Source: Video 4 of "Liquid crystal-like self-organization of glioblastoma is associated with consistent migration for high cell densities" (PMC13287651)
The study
The authors use live imaging of established and primary human glioblastoma cell lines to test how cell density, through single divisions, density gradients and overall crowding, relates to migration.

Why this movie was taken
It is one of the cell exclusion assays. Cells, probably untreated LN229, were seeded inside a confining ring in a 12-well plate and grown to confluence over 24 h; the ring was then removed and imaging began. Single-panel phase contrast, with no fluorescent marker. The cell layer starts at the bottom and the cell-free area is above it. The assay was imaged every 5 min for 60 h, but the movie has 267 frames and no printed clock, so its frame interval is uncertain. No scale bar is shown.

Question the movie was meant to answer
What do the layer, its front and the shape and arrangement of its cells do after the confinement is removed?

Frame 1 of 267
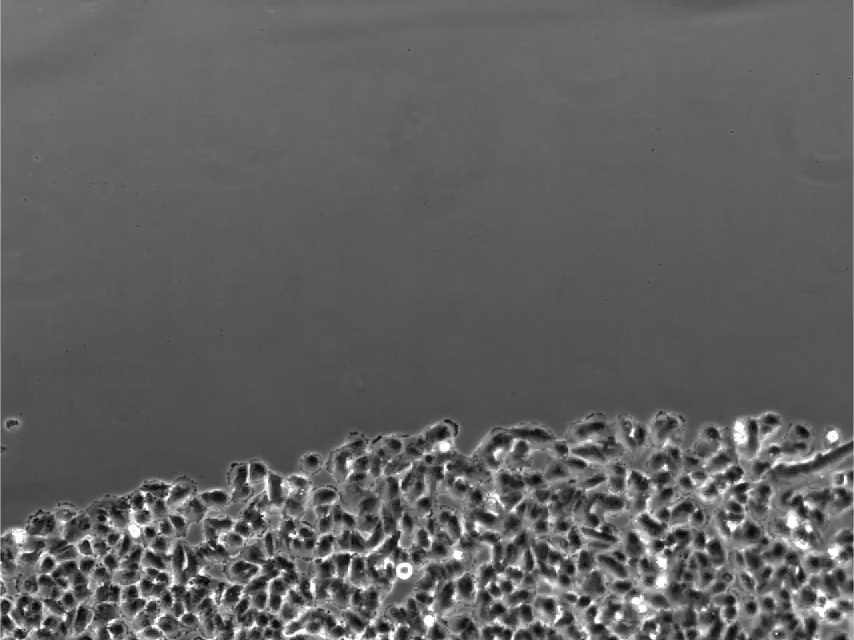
The glioblastoma cells, probably LN229, form a crowded sheet that has just lost the barrier holding its edge, so the cells at the margin now have open substrate on one side and neighbours on the other. Glioma cells generally crawl by extending actin-driven lamellipodia, gripping the substrate through integrin adhesions and pulling the rear forward with myosin. They are usually less tightly joined than epithelial cells, so a front can advance as a sheet, as streams or as single cells. Contact inhibition of locomotion would bias protrusion toward free space. Division would also keep supplying cells from behind, unless this is the mitomycin C arm, which one frame cannot exclude. The assay asks how the layer spreads as its density falls, and whether elongated cells come to align like rods in a liquid crystal.

At this moment the layer is still compact. Most cells are short and polygonal or rounded, with only small gaps and no shared orientation beyond a cell length, as expected where crowding limits spreading. Several edge cells already show thin, ruffled margins facing the open area, probably early lamellipodia, but no cells stream ahead. The scattered phase-bright round cells could be mitotic, dying or loosely attached; one frame cannot separate these.

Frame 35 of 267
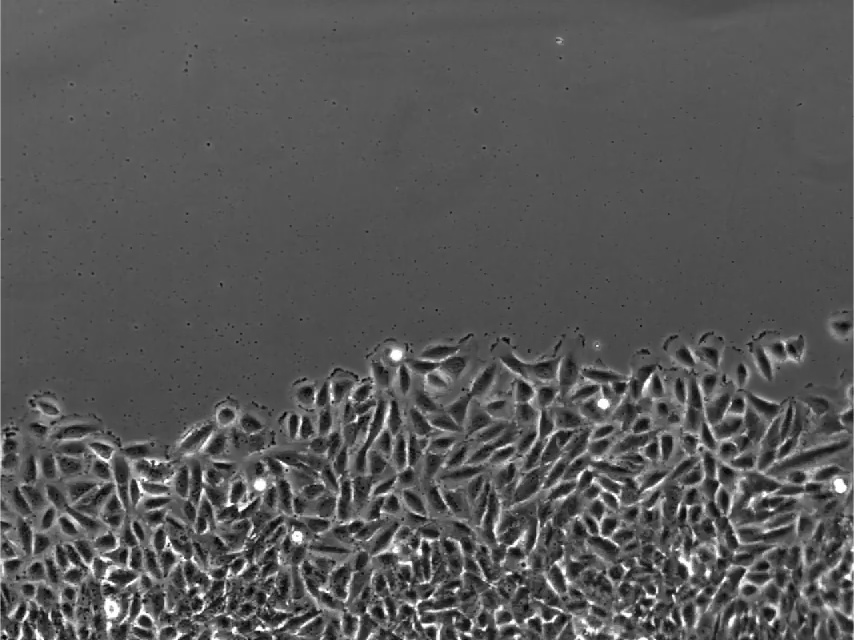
The layer is loosening from its margin inward as cells crawl and spread into free space. On the higher side of the margin the front barely moves at first, then gains speed, perhaps while edge cells build adhesions and polarise. Most leaders now carry broad, thin lamellipodia facing the open substrate, consistent with contact inhibition of locomotion. The front remains mostly continuous but ragged, and a few cells have pulled clear of it, which suggests weak cell-cell adhesion.

Many rows back, cells that were short and polygonal have become spindle-shaped with wider gaps, while the deepest cells stay small and packed. A density gradient has therefore formed. Because the advancing zone thins, migration and spreading probably drive this early advance more than proliferation does, although division may contribute. Neighbouring spindles now lie parallel in small patches of differing orientation: local, rod-like alignment without long-range order. Traction from the leaders or simple steric packing could each produce it.

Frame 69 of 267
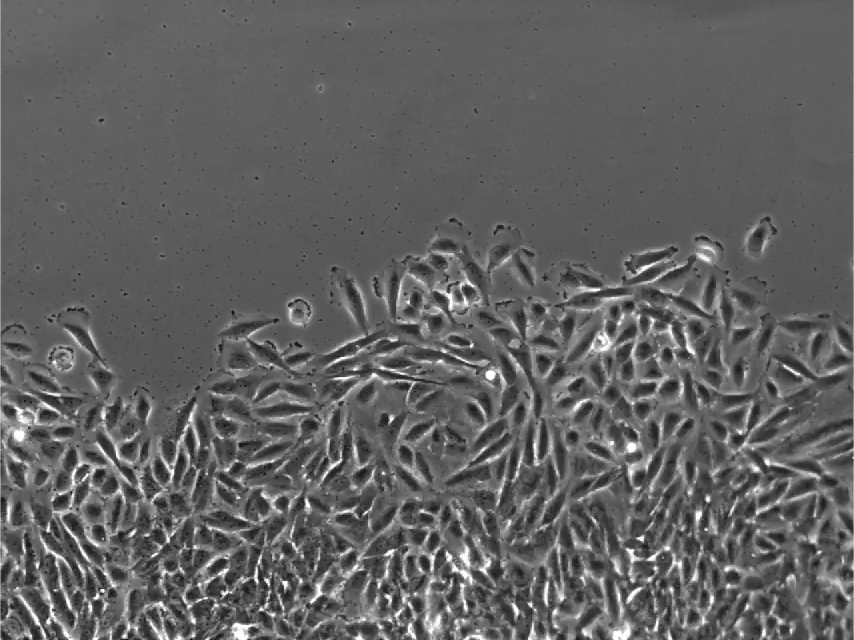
The sheet keeps advancing, but unevenly. A few leaders pull out from the middle early, then progress more slowly while followers fill in behind them, leaving a broad bulge beside a lagging notch. Some leaders trail a tapered rear behind a fan-like lamellipodium, so they are clearly polarised, and isolated cells still break away.

Loosening now reaches the deep rows, where many small packed cells have lengthened, often roughly along the direction of advance. Just behind the bulge, however, a band of very slender cells lies nearly parallel to the front and curves around a sparser patch of shorter cells. Alignment therefore spans larger patches with bends between them, somewhat like domains in a nematic liquid crystal. Uneven pulling and steric packing probably combine to produce it; still images cannot separate them.

Bright rounded cells and close pairs appear and vanish, probably including divisions. One compact bright body rides with a leader through much of the interval, which fits a dead or loosely attached cell better.

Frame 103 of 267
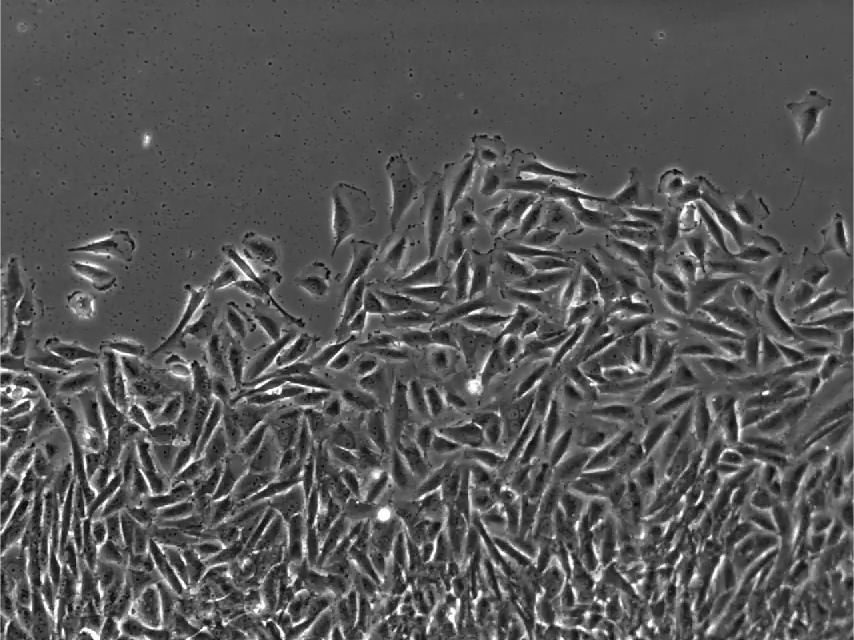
The sheet keeps invading at a fairly steady pace, and its alignment pattern is being rebuilt as cells move. The slender band behind the bulge persists for most of the interval, then loosens as the front leaves it several rows behind. Short cells in the sparse patch it enclosed become spindles, and new parallel patches form beside it. These domains are therefore transient, consistent with motile rods reorienting as neighbours push and slide. Deeper, long spindles now lie side by side roughly along the direction of advance across much of the rear zone, most clearly on the low side. The zone's order parameter climbs from about 0.4 to above 0.5, so lengthening and order have spread rearward as crowding eases.

The bulge pulls further ahead of the lagging side, although leaders partly bridge the notch. The detached cell beyond the high side stretches out, then spreads into a fan with a thin retraction fibre behind, so it can polarise and crawl without neighbours. On the low side, a second cell crawls out of the margin, catches the detached leader and travels pressed against its flank, while a third follows. Contact therefore does not immediately repel these cells, and the front gains outriders here by recruitment from the margin rather than by division.

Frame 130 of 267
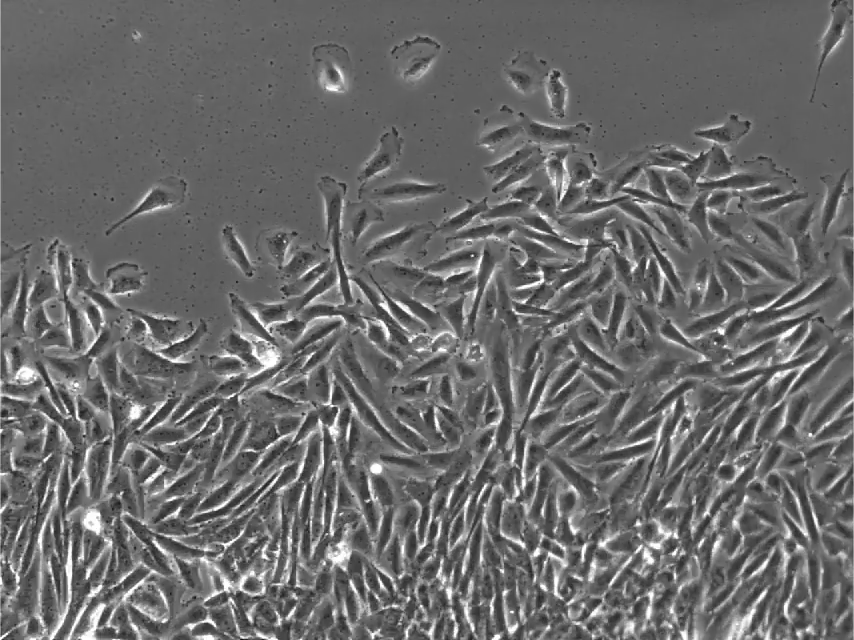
The front is shedding leaders: individually crawling cells now outrun the sheet. Two cells from the bulge's flank keep broad lamellipodia pointed into free space and pull several cell lengths ahead, while the continuous low margin, which had advanced steadily, nearly stops. The loner beyond the high side also keeps moving outward with a long tapered rear. Persistent polarity plus weak cell-cell adhesion would explain this escape, probably helped by contact inhibition at their rear.

Behind the notch, short, mixed-angle cells lengthen into slender spindles and merge into a larger aligned patch. Its oblique streams meet a steeper bundle at a persistent apex, around which the orientation turns by half a revolution, as at a comet-like (+1/2) nematic defect. Across the rear of the sheet spindles now share an orientation close to the direction of advance, with an order parameter near 0.6. Order is thus coarsening, probably through steric alignment and mutual sliding, though the front half stays a patchwork and the deepest cells remain packed.

Inside the bulge, a spread cell rounds into a smooth sphere, stays round for about three frames, becomes a doublet and respreads two frames later. This is very probably a completed division, so at least some cells still cycle.

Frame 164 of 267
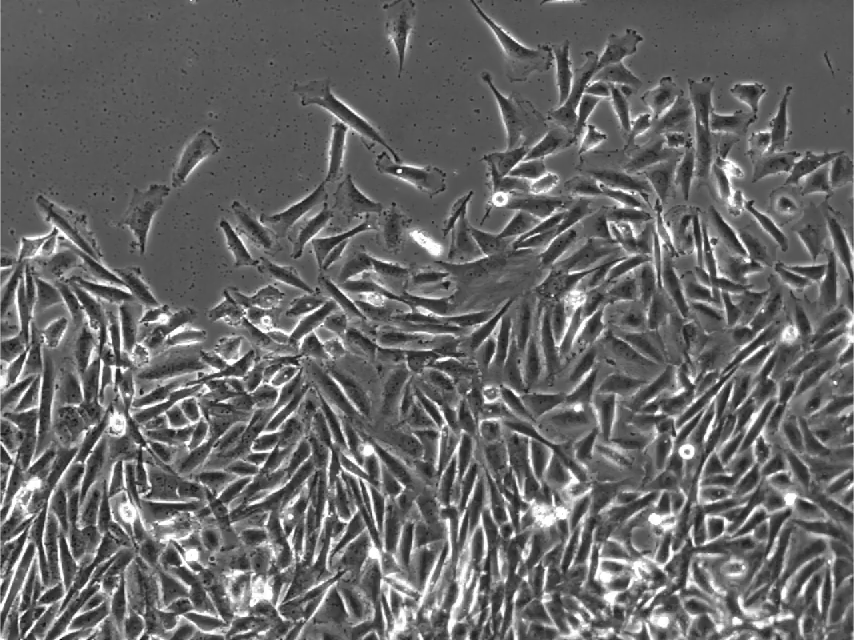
The front is breaking up further as outward crawling outpaces cohesion. The two leaders that had outrun the sheet crawl out of the field, and others detach behind them. The low-side loner travels less, briefly loses its long tail, then elongates again, so polarity is renewed between pauses. A second cell from the low margin follows it. The bulge extends into loose, branching files of touching cells, while the notch floor barely advances.

Inside, aligned domains keep being remade. Spindles still splay rearward from the comet-like apex, and slender cells form a new band parallel to the margin beside a broad, flattened area, probably thinly spread cells. The oblique patch behind the notch, however, now contains short, blocky cells at mixed angles, so the coarsening I described there was temporary. Across the rear zone, alignment with the advance starts to weaken while bright rounded bodies become more numerous. Local crowding, cell loss or shear could disrupt it.

Near the bulge's flank, a cell stays a smooth sphere for at least eleven frames, over three times as long as the cell that divided inside the bulge, before becoming an irregular, elongated bright body. A neighbour stays round just as long. Delayed mitosis fits better than ordinary division, though dying cells could look similar.

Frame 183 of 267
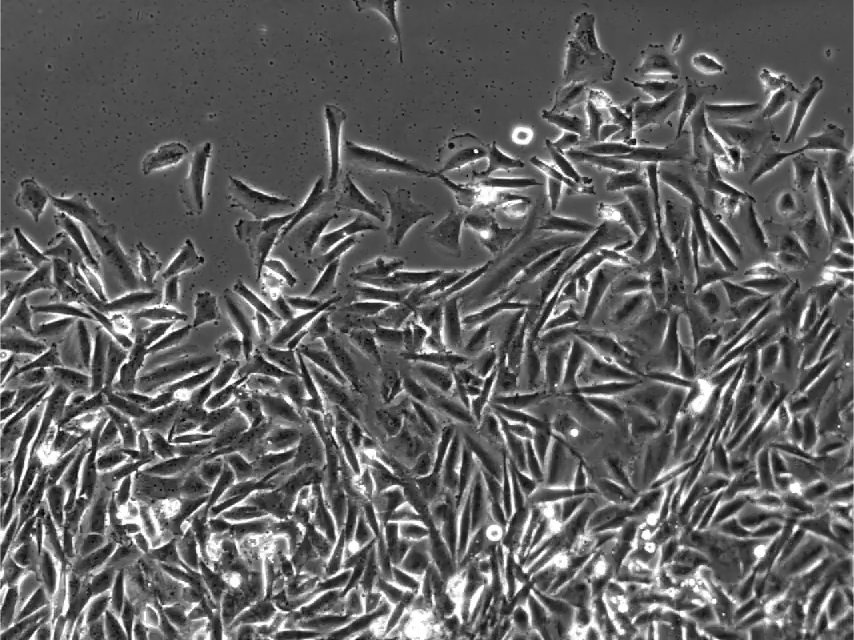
The front is pausing and regrouping: leaders lose polarity or turn faster than they escape. One long leader stretches thin, then retracts its outward end and shortens back toward the bulge's cells. Another swings sideways to rejoin the bulge's tip. On the low side, the follower catches the loner and they end up side by side with little further advance. Contact inhibition alone would favour continued escape, so these reversals suggest that adhesion, tail recoil or spontaneous repolarisation also matters. Meanwhile, cells from both flanks begin to narrow the notch.

Behind the low margin, spindles that pointed along the advance now lie largely parallel to the edge, so alignment does not simply track migration direction. The blocky patch behind the notch lengthens into oblique spindles again, then becomes mixed, while the comet-like apex persists. Elsewhere, spindles radiate from small nodes, probably where differently oriented domains meet. Beyond the bulge, a bright, retracting cell rounds within about one frame into a smooth sphere and stays undivided for about eleven frames. That abrupt, smooth rounding resembles entry into mitosis, but it lasts far longer than the earlier division, so arrest is likely. The earlier long-rounded cell respreads as one ruffled cell, without a clear pair of daughters.

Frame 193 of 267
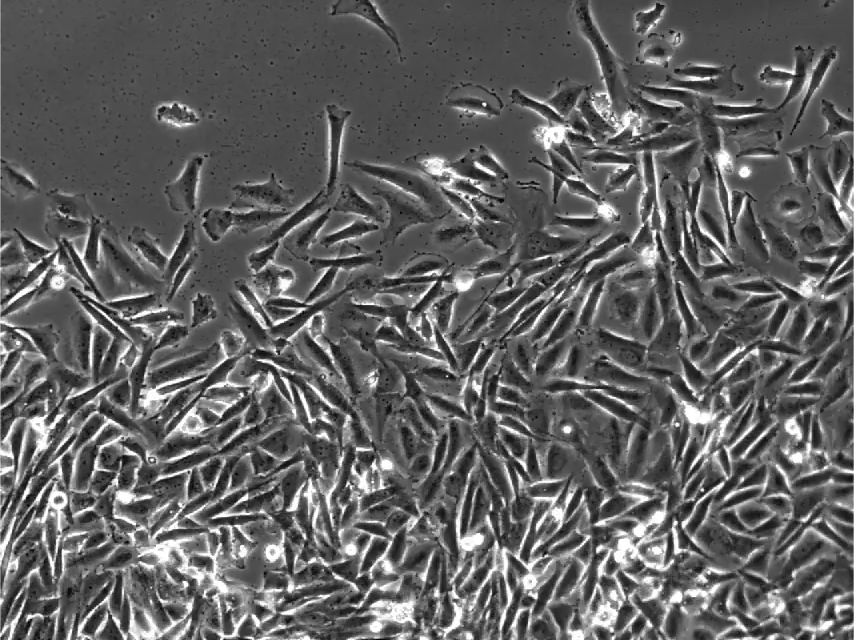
The front resumes outward crawling as the regrouped leaders separate again. On the low side, the loner leaves its follower and moves further into free space, although it becomes compact and loses its long tail, while the follower broadens and stays near the margin. Delayed contact inhibition could explain this, but so could independent repolarisation. A fan-shaped cell also pulls away from the bulge's flank, and a tip leader stretches outward while its rear stays among the bulge's cells. One long stalked cell widens at its end without advancing, so protrusion alone does not produce migration.

The long-rounded cell beyond the bulge elongates as one body, without a visible cleavage furrow. It trails a tethered, blebbing fragment, then becomes a bright, granular mass against the flank cells. No daughters respread, so failed division ending in mitotic slippage or death fits better than successful division.

Deep on the low side, one node of radiating spindles opens up and longer oblique streams form, while blocky cells persist alongside. Behind the bulge, oblique streams still meet the steep bundle, so some domain boundaries outlast the rearrangement around them.

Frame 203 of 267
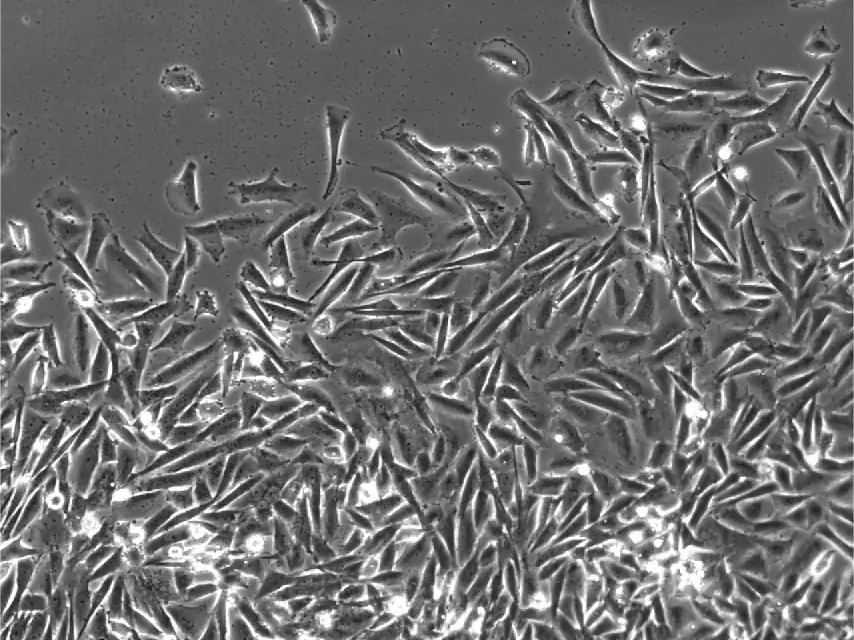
Leaders keep exploring free space, and how well they travel depends on their polarity. The fan-shaped cell off the bulge's flank holds one smooth, crescent-shaped lamellipodium and glides further out, while the compact loner moves more slowly. The follower forms a similar crescent but faces sideways along the margin, so it gains little ground. The stalked cell's tapered rear has come free of the cells behind, yet its widened end does not advance; attachment to neighbours was probably not all that held it.

The bright granular mass on the bulge's flank stays compact for several frames before it can no longer be told from the spread cells around it. One neighbouring spindle rounds and ruffles without cleaving, so brief retraction, not division, explains it. Another granular cell is followed by two parallel slender profiles, for which division remains possible. Cells from both sides nearly meet across the mouth of the notch, leaving a gap behind.

Deeper on the low side, blocky cells give way to longer oblique streams, and behind the bulge spindles stack in nested arcs. Both fit steric alignment during sliding. The comet-like apex persists, so local ordering has not erased that boundary.

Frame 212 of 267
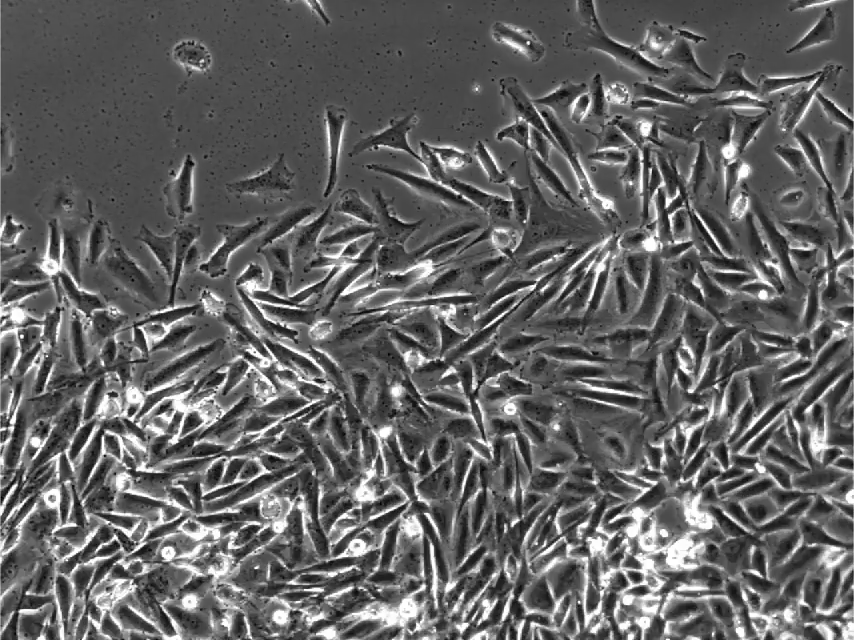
The leaders are remodelling their polarity faster than the sheet advances, and shape predicts travel less well than my last note implied. The fan-shaped cell loses its crescent lamellipodium, narrows into a bar and drifts only a little outward, while the compact loner, ruffled all round, now covers at least as much ground. The follower also folds its crescent into a spindle pointing outward without advancing. Such switching probably reflects one actin front collapsing before another takes over. A bulge-flank cell grows several protrusions at once, with little net advance, and the stalked cell stays put.

The notch is not healing steadily: cells that nearly met across its mouth part again, although a slender cell now stretches across its base.

Deep on the high side, shorter cells give way to long oblique spindles, whereas low-side streams partly fragment into short, mixed-angle cells. Local order is thus rising and falling together in different regions. Spindles still fan from the node beside a broadly spread cell behind the bulge.

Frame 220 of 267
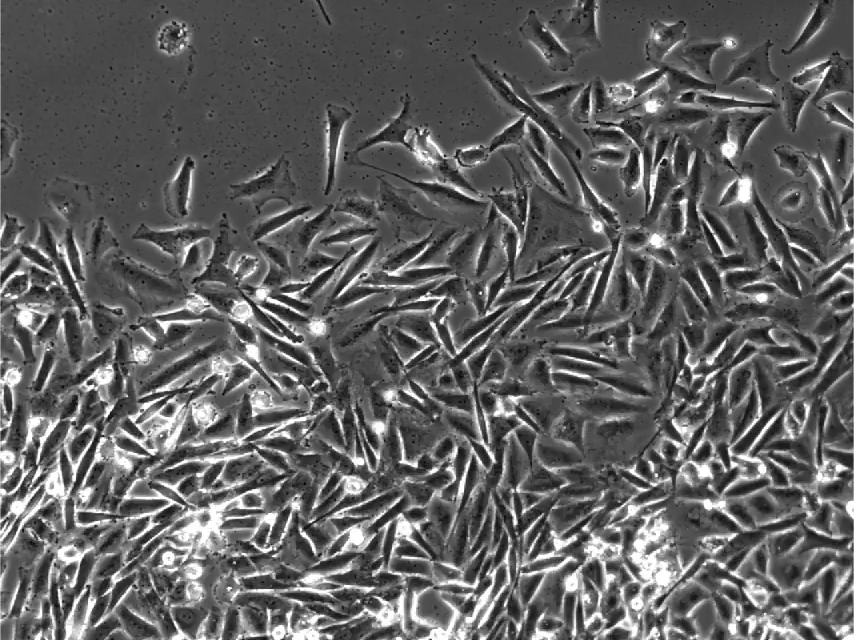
The leaders are splitting between persistent crawling and reversible contact. The compact loner keeps moving outward without a long tail, leaving specks along its path that are probably membrane shed by its rear. In contrast, the bar-shaped cell turns back beside a stretched leader, which pulls in its long body and broadens. On the bulge's flank, a slender leader pushes further out while spindles behind it stay joined end to end, back to the persistent radiating node. This resembles a stream rather than a lone escape. The stalked cell and the follower barely move.

Beside that leader, two separate cells shorten, brighten and ruffle. Neither becomes the smooth sphere typical of mitosis, so retraction or blebbing is the likelier reading.

Deep on the low side, short mixed-angle cells partly lengthen back into oblique streams, and a bright cluster becomes compact with spindles radiating around it. In other nematic cell layers, cells pile up or are extruded at some defects. Something similar may happen here, but debris or dying cells could also simply collect there.

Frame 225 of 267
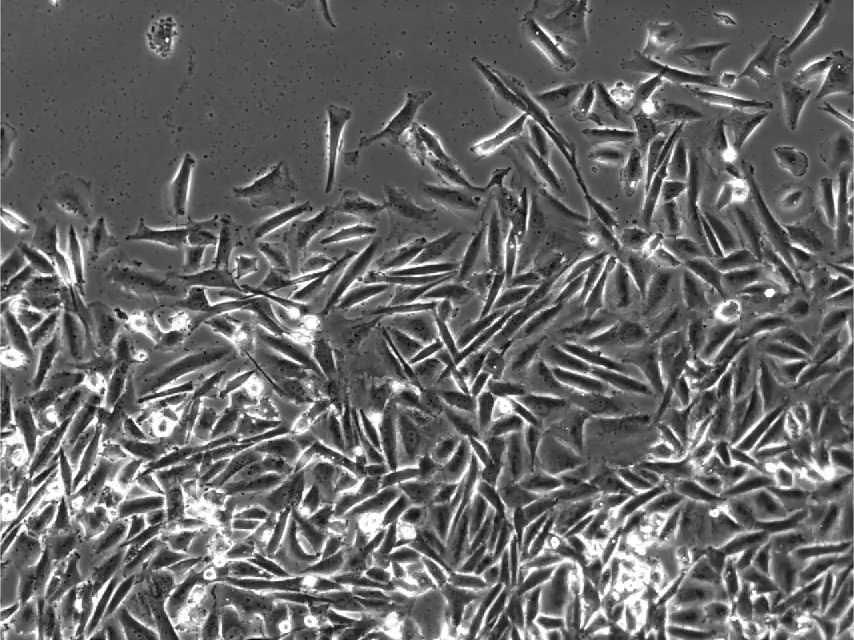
The outer leaders have almost stalled, while contracted cells in the front become motile shapes again. The loner, still compact and without a tail, drifts mostly sideways and gains little distance. The bar-shaped cell, its neighbour and the stalked cell also hold their places. Without one dominant lamellipodium, their protrusions and tractions may largely cancel.

On the bulge's flank, the two ruffled cells stretch out again. The smaller one lengthens beside a triangular neighbour, so two slender profiles lie side by side, and the larger one becomes a single granular spindle. Both cells were already separate before this, so respreading after temporary retraction explains the change without division, and it argues against death.

Deep on the low side, the bright cluster opens and then gathers again as a looser, granular mass. The radiating pattern I described there was short-lived, so it is weak evidence for pile-up at a defect. Just toward the front, spindles link into a longer oblique stream, consistent with steric alignment, while the stacked spindles behind the bulge persist.

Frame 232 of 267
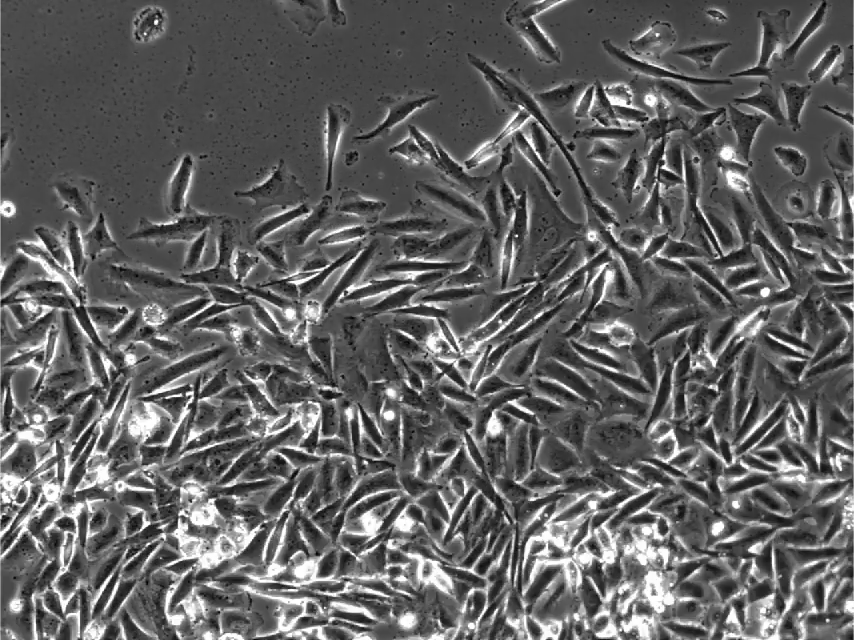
Most leaders still gain little ground, but one frees itself from its neighbours. The branched cell on the bulge's flank draws in its side protrusions and becomes a thin spindle, leaving a small dark body where its tail ended. Contraction probably tore the tail from a firm adhesion, although the remnant could be debris. The loner creeps slightly outward, while the stalked cell holds its place.

On the low side, spindles behind the margin join end to end into an inward-running file that meets a differently tilted bundle at a kink. Alignment can thus lengthen a stream while keeping a domain boundary, probably because cells slide more easily along neighbours than across them. The spindles stacked behind the bulge also persist.

The deep low-side cluster repeatedly tightens and loosens, then holds several rounded, granular bodies. Another granular body nearer the margin stays round, without visible respreading. This favours dying or loosely attached cells over mitosis, and a lasting defect still need not be the cause.

